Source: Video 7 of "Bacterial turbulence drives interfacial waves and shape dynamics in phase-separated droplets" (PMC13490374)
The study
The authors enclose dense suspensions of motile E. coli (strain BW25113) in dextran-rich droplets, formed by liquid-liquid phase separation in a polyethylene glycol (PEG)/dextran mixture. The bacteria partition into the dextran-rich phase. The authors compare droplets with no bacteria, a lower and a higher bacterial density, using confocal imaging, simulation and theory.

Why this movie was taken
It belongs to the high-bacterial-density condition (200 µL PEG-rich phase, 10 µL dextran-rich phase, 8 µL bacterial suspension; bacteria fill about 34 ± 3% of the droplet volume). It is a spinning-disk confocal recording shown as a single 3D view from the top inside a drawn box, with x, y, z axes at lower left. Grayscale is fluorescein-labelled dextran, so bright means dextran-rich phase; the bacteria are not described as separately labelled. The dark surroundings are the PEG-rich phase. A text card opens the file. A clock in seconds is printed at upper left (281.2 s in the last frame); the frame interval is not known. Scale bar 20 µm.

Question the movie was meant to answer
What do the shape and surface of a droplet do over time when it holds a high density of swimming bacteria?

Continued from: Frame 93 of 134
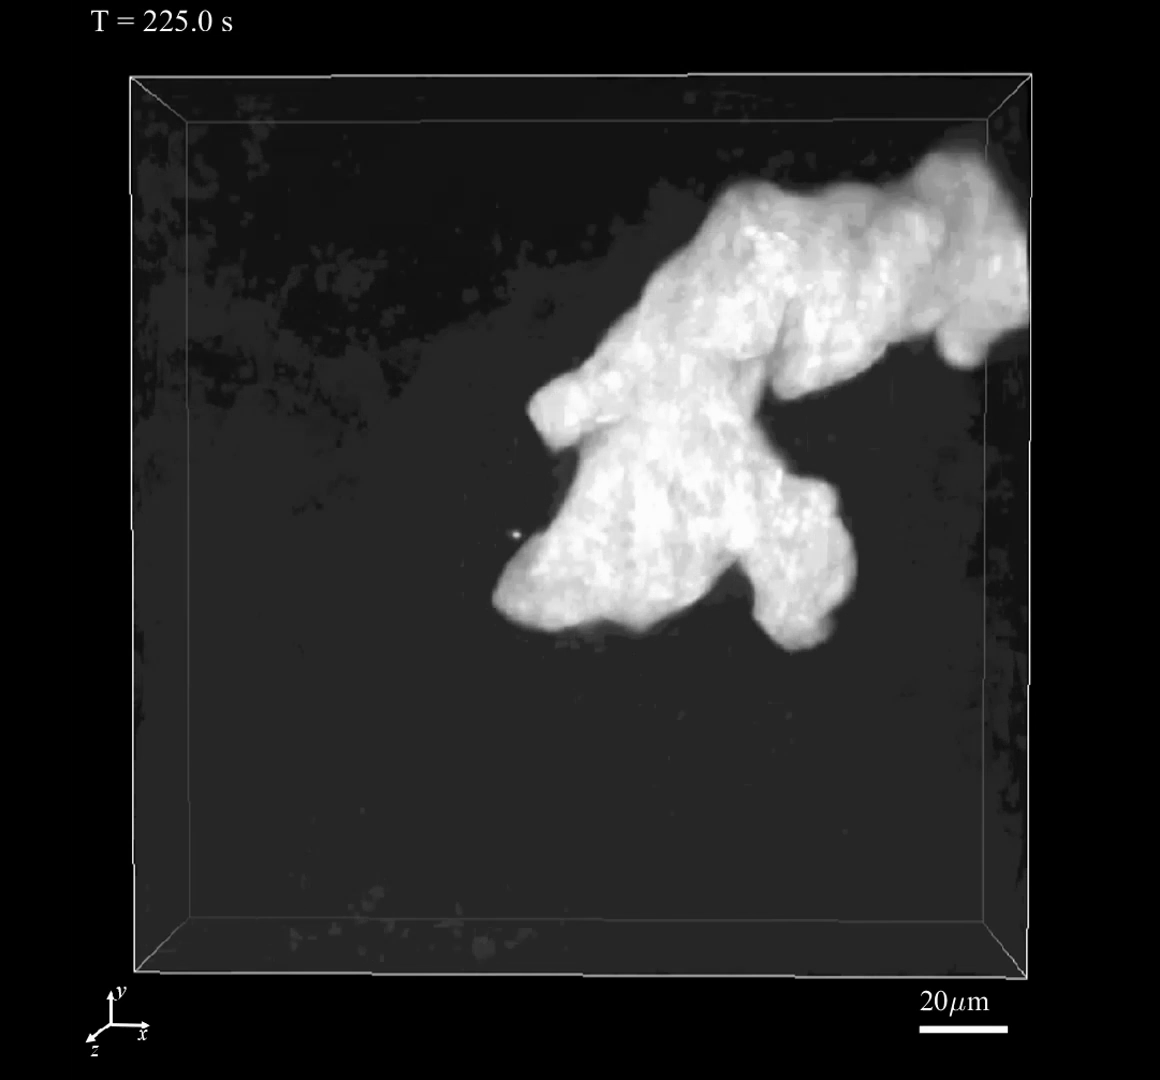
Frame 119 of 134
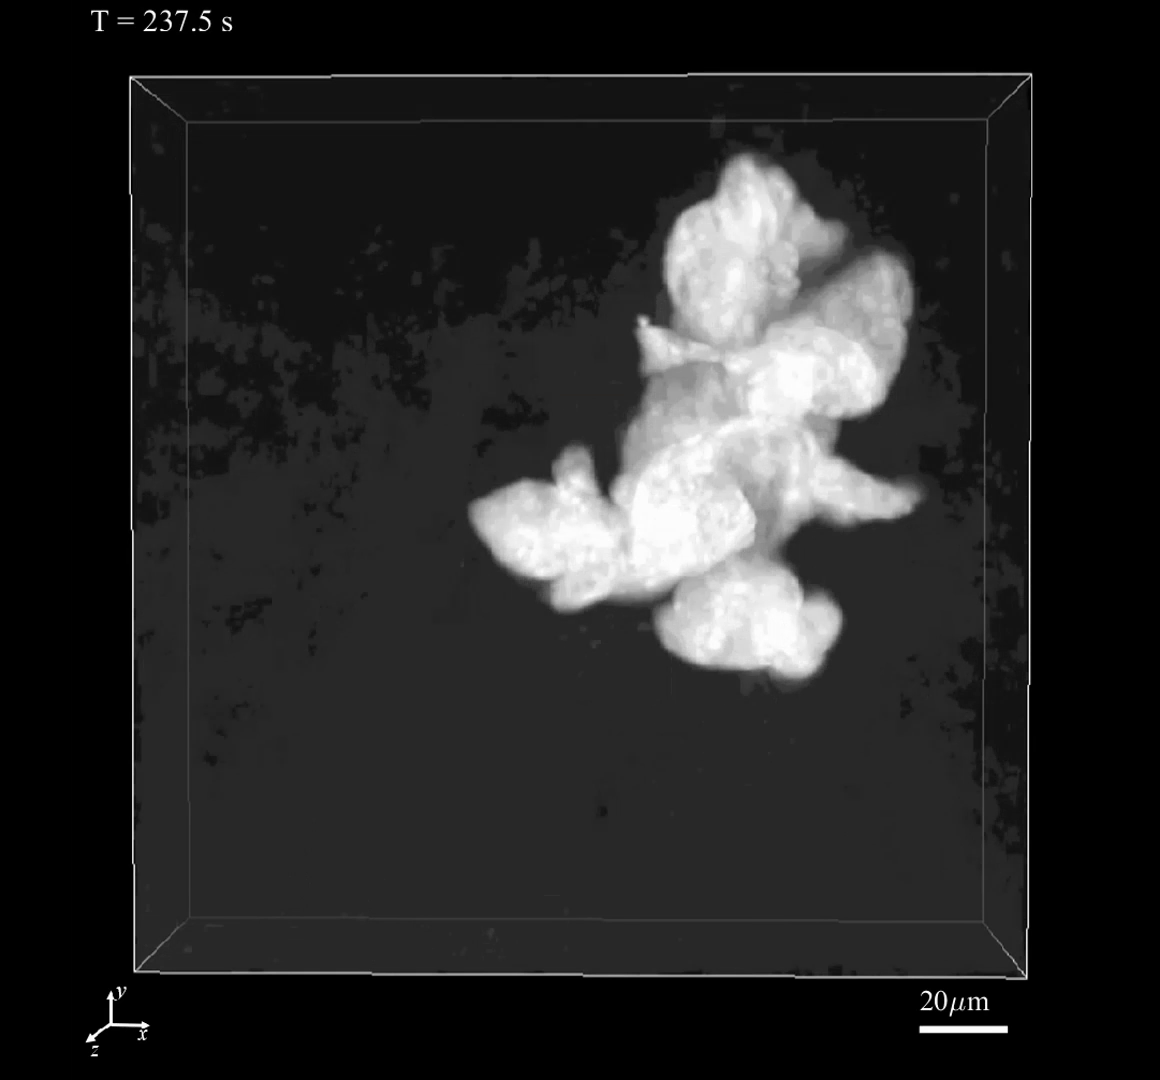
The bacteria have now made the strongest candidate yet for a true hole through their droplet, and lost it within one 6 s interval. At 231.2 s, where the authors placed an arrow, a gap about 12 by 6 µm lies between a side lobe, the trunk and the lower body. Its floor is as dark as the surrounding PEG-rich phase, unlike the earlier dextran-floored folds, and a thin, dim bridge closes its outer side. A lobe pushed out by swimmers probably bent back and fused with the body, making a handle, although puncture of a thinned region or a bridge merely overlapping in depth remains possible.

By 237.5 s the stretched body, about 155 µm long, had folded into stacked lobes spanning about 120 µm. Closure, rupture of the bridge or covering by these folds could each explain the missing gap. A side lobe tethered by a thread a few micrometres wide is also no longer distinct, probably reabsorbed, while a new tapered arm about 25 µm long shows that local pushing continues.

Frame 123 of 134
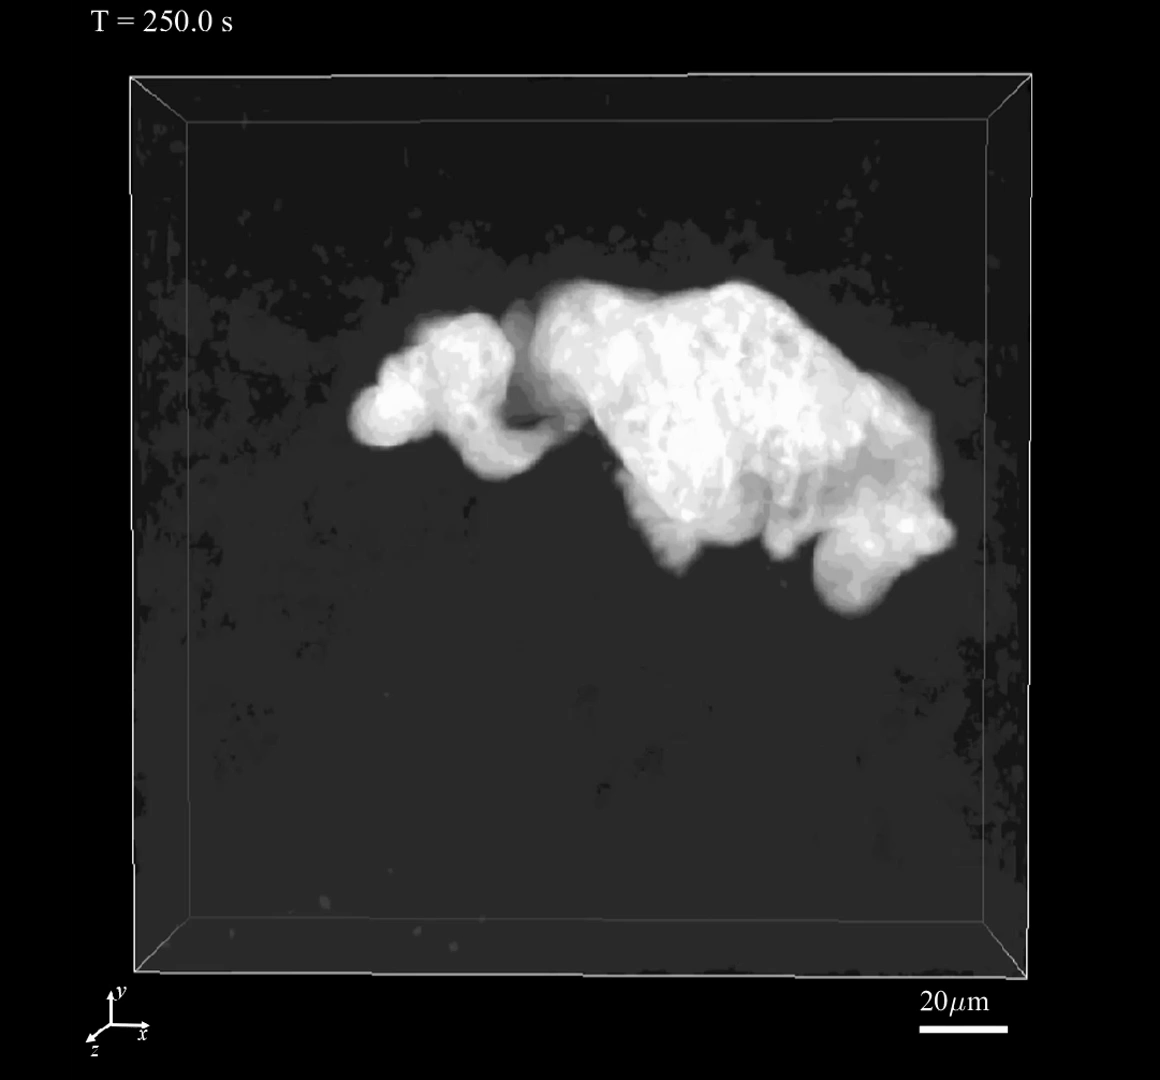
The bacteria have again turned a folded droplet into an elongated one, this time crosswise, with most of the extension at one end. By 243.8 s the stacked lobes and tapered arm had given way to a thick body about 107 by 92 µm, with two blunt fingers pointing down from it. The fingers nearly touched at their tips around a dark cleft, so fusion there could have made a handle. Six seconds later neither finger was distinct; their facing sides may have fused and filled the cleft, or the body may have turned in depth.

The droplet now spans about 138 µm. One end advanced about 24 µm, some 4 µm/s, while the other moved only about 5 µm, perhaps because a local group of swimmers drove that lobe.

That lobe is tethered by a curved arm that tapers where it meets the body. Behind the arm, dim dextran floors most of the gap, so the small dark slit beside it is only a weak hole candidate. No piece has clearly separated.

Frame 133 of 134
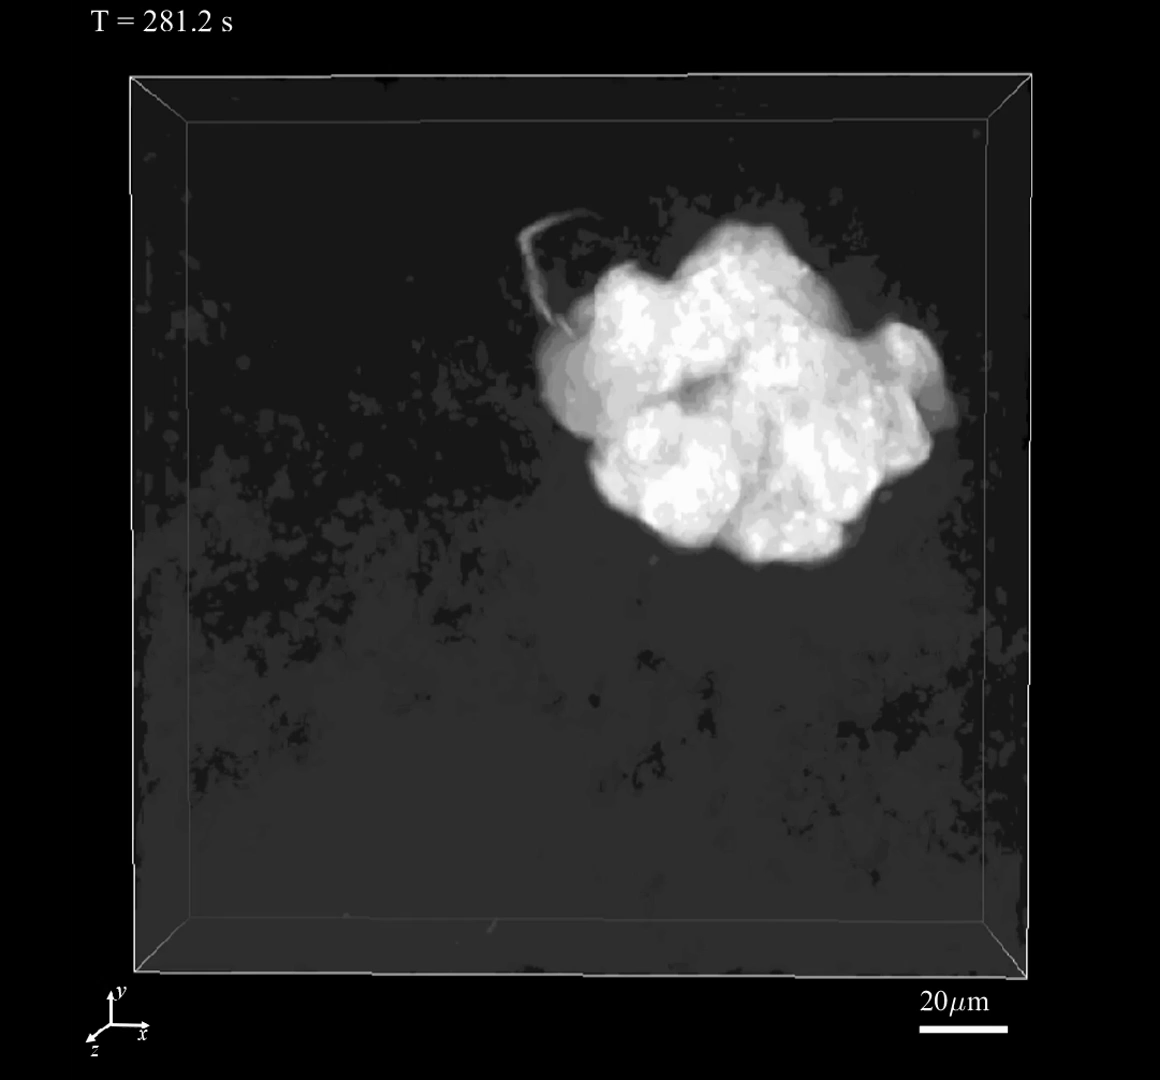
The bacteria stretched the droplet to the edge of the imaged volume once more, then packed it into a lobed mass about 93 by 77 µm. By 256.2 s the tethered lobe had gone and new arms had grown, one bent into a hairpin. At 262.5 s three masses joined by narrow waists spanned at least 130 µm, as competing swimmer groups might produce. A fragment about 9 µm long lay apparently free beside one arm, though a link in depth could be hidden, and it was later no longer distinct. The images at 268.8 and 275.0 s are the same picture repeated, so they do not show a pause in swimming.

A kinked dextran thread, about 40 µm long and 2 to 3 µm wide, now leaves the body. A few swimmers may have pushed it out from inside, as E. coli extrude tubes from lipid vesicles (PMC9407364), or it may remain from a withdrawn arm. In another high-density recording from this study, similar kinked threads grow from droplets and can come free of them. The central dent has a dextran floor, so it is probably a fold. After 281 s, tension still has not imposed a lasting sphere.

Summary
The system turns swimming into shape change: flagella drive *E. coli* through the dextran-rich phase, and the crowded cells probably align, stir it and push out its low-tension boundary. At 0 s the droplet was already branched, about 130 µm long. It came closest to round at 25 s (70 to 78 µm across) and was elongated again 6 s later. It probably fused with a smaller neighbour between about 44 and 56 s, without rounding up afterwards. From then on it alternated between extended bodies (about 130 µm at 62.5 s, at least 150 µm at 225 s, about 155 µm at 231.2 s) and compact, folded masses, often within 6 s. Its ends moved at roughly 3 to 6 µm/s or more, well below the roughly 30 µm/s of a free healthy cell (PMC3917375), which is plausible for crowded groups moving a boundary. Necks thinned and refilled, arms bent and were reabsorbed, and the trunk arched at 181.2 s. A candidate hole appeared at 231.2 s and was gone by 237.5 s. At 281.2 s the droplet was a lobed mass with a thin thread, so tension smoothed it locally but never imposed a lasting sphere.

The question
The movie answers the shape question clearly: a droplet crowded with swimmers stays strongly non-spherical, and repeatedly stretches, branches, folds and changes axis (frames 31, 41, 73, 79, 93, 133). Its surface carries lobes, fingers, necks and threads that come and go within seconds. It answers the topology question only partly. Frame 35 to frame 41 supports fusion, and the gap at 231.2 s, marked by the authors, is the best evidence for a handle: it alone is as dark as the PEG-rich phase and firmly enclosed. Lasting break-off was not seen, and one viewing angle cannot exclude overlap in depth. Bacterial activity is inferred, because cells are not labelled and this movie has no bacteria-free control. In a companion recording, droplets without bacteria or at the lower density stay small and mostly rounded while high-density ones grow large and irregular, which supports the inference but does not isolate motility.

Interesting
1. The droplet forgets its axis quickly. Long axes one image apart (6.25 s) are still partly correlated (0.39 on a scale where 1 is parallel), but after 12.5 s the correlation is near zero. This may be how long a group of aligned swimmers keeps a common direction. Moderate confidence for the memory time in projection, low for its cause; streaks in the dextran do not help, because they keep one image direction whichever way the trunk points. Test: image faster, label the cells, map alignment and flow in 3D, and compare non-motile mutants.

2. At 281.2 s a thread about 40 µm long has a sharp kink and shows no beads. Tension usually breaks a passive liquid thread into drops, so cells may support it, perhaps a few swimmers or one filamentous cell. Low confidence, since the thread may simply be young, and similar threads in another high-density recording come free of their droplets. Test: label membranes and flagella, image faster, and add a division-blocked strain.

3. The droplet's projected centre shifted roughly 60 µm between 62.5 and 281.2 s, about 0.3 µm/s net. Internal swimming might propel the whole container, but background flow or fusion with an unseen droplet could also shift it. Low confidence. Test: add tracer beads outside, use a wider field, and compare droplets with immobile cells.

